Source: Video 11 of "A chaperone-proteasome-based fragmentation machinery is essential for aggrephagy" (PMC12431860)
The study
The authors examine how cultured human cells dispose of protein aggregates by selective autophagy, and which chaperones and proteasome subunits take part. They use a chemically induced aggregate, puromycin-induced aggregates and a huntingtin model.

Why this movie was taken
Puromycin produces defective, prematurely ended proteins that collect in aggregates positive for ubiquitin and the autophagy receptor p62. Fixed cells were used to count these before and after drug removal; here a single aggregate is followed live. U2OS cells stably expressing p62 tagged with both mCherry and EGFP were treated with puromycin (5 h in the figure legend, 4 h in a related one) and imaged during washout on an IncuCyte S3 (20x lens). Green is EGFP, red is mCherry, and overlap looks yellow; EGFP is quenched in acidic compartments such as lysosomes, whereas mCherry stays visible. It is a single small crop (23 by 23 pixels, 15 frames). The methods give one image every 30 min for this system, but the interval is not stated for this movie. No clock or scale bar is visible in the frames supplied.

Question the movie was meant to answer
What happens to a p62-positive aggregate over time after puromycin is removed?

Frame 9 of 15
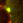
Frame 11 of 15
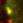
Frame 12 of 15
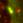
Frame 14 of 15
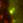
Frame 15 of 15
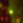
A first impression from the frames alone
A compact p62 body becomes a two-lobed dumbbell after hours of stability and keeps a near-constant lobe spacing. Frames: the body is compact through about frame 7, stretches in frames 9-10 and has two bright lobes joined by a bridge in frames 11-14. By eye, the lobes stay about 3.5-4 crop pixels apart throughout, even when the pair changes orientation. Established: condensates that fuse or round up under surface tension relax toward one sphere, and free fragments drift apart. Inference: a dumbbell that neither relaxes nor separates over four images suggests a gel-like or solid aggregate, a tether (membrane, filament or ubiquitin-p62 contacts), or a stalled break-up intermediate. This may be the fragmentation step of clearance seen live in an amorphous, non-designed aggregate. Two touching bodies remain possible.

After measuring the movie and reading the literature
Dumbbell-shaped protein clump is the paper's marked fragmentation
In one filmed p62-coated protein clump, a two-lobed shape appears and one lobe then disappears; the authors already marked this event as fragmentation, and by their labels it lasts minutes, not hours.

First, the limits. This is one body in one movie. The tests that would show one object splitting rather than two touching (depth stacks, faster images), what it is made of (bleaching of a puromycin body), or what causes it (the same movie without the chaperones or 19S) are not in the files.

Cells clear some protein clumps by first breaking off pieces small enough for autophagy. Here a p62-coated clump is followed after puromycin washout. The first reader saw it become a dumbbell with near-constant spacing, and suggested a gel, a tether or a stalled break.

The shape is real but barely resolved. Two spots fit better than one in green in frames 10-13; in frame 14 the fit is no better than in control frames, and the second lobe is seen by eye in both colours. A dip separates the lobes only in frames 12 and 13. Green spacing is 3.9, 3.6, 3.5 and 3.2 pixels in frames 11-14, about 2.2 micrometres. Simulation shows the fit could have found other spacings, but this one equals a spot's width, as any touching pair would give.

The claimed hours of stability fail on the printed times: Fig. 6d labels these images 5.05 to 5.47 h, 25 or 42 minutes in all, so the dumbbell spans 5-9 minutes. The Methods' 30-minute interval conflicts and I cannot resolve it. Frames 2-4 also carry a tail.

The event is in the source paper. Arrowheads mark frames 2-4 and 10-14, and text and caption call it fragmentation. Only spacing, angle and lifetime are added here.

I slightly favour a piece parting from a non-liquid aggregate (48%). The body is compact, then long, then two-lobed, then single. In a different, designed aggregate, the authors show persistent necks, beaded sub-units and almost no bleaching recovery, and p62 bodies are known as low-liquidity gels, so failure to round up in minutes would be unsurprising. That is analogy, not a test.

Several measurements go against it. Green rises about 18% and red 87% from frame 10 to frame 11, which a simple split would not give, although clipping and display scaling could. The axis turns about 55 degrees in frame 14, the lobe is never seen detached, and in Video 2 separate bodies touch again and apparently join. Two touching or turning bodies remain nearly as likely (40%). Nothing here requires a special tether.

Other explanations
(1) Two bodies that touch, or a pair turning into the image plane (about 40%). For: spacing equals contact distance; lobes are resolved by a dip in only 2 frames; signal rises at frame 11; frames 2-4 already show a close second spot; Video 2 bodies part and rejoin. Against: frames 5-9 are compact in green; frame 10 elongates first.
(2) A separate body passing above or below (about 10%). For: signal rise at frame 11, turn and dimming in frame 14, mobile puncta nearby. Against: steady axis in frames 10-13; second lobe is green-rich, while most neighbours are red-rich.
(3) Imaging artefact such as motion, channel shift or compression (about 2%). Against: same lobe positions in both channels and in the authors' separate panels. The red jump in frame 11 may itself be display scaling.
(4) A specially stable tether or stalled fission: not separable from ordinary adhesion.

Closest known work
PMC12431860 (source, opened): same body, same frames, called fragmentation. Left as new: only the measured spacing, lifetime and orientation of this one pair.
PMC7782522 (opened at passages): p62 bodies are low-liquidity gels that occasionally fuse; no splitting in the passages read.
PMC12059050 (opened at passages): aggresomes break into fragments before aggrephagy, needing p97 and HSP70/DNAJB6; different aggregate.
PMC13286942 (opened at passages): 2026 review summarising fragmentation before aggrephagy, including puromycin aggregates.
PMC13270050 (opened at passages): phosphorylation turns p62 condensates into compact gels.
PMC8520732 (word search only): live PIM aggrephagy; none of the searched words (fragment, split, piecemeal, dumbbell, pinch) found.
PMC6185936 (not opened; abstract): PIM assay.

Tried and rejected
Fit-imposed spacing: rejected by simulation. Single-channel artefact: rejected, both channels agree. Duplicate frames: none. Hours of stability: rejected on the printed times, though these conflict with Methods. Not rejected: arrival of a second body, because signal rises from frame 10 to 11. No trend in whole-body G/R (1.13-1.80). Four literature searches (17, 18, 25, 26) found no separate report of lobed puromycin p62 bodies; this does not establish absence. Corrected on re-check: bridge values and the weight of the frame-14 fit, which my first draft overstated.

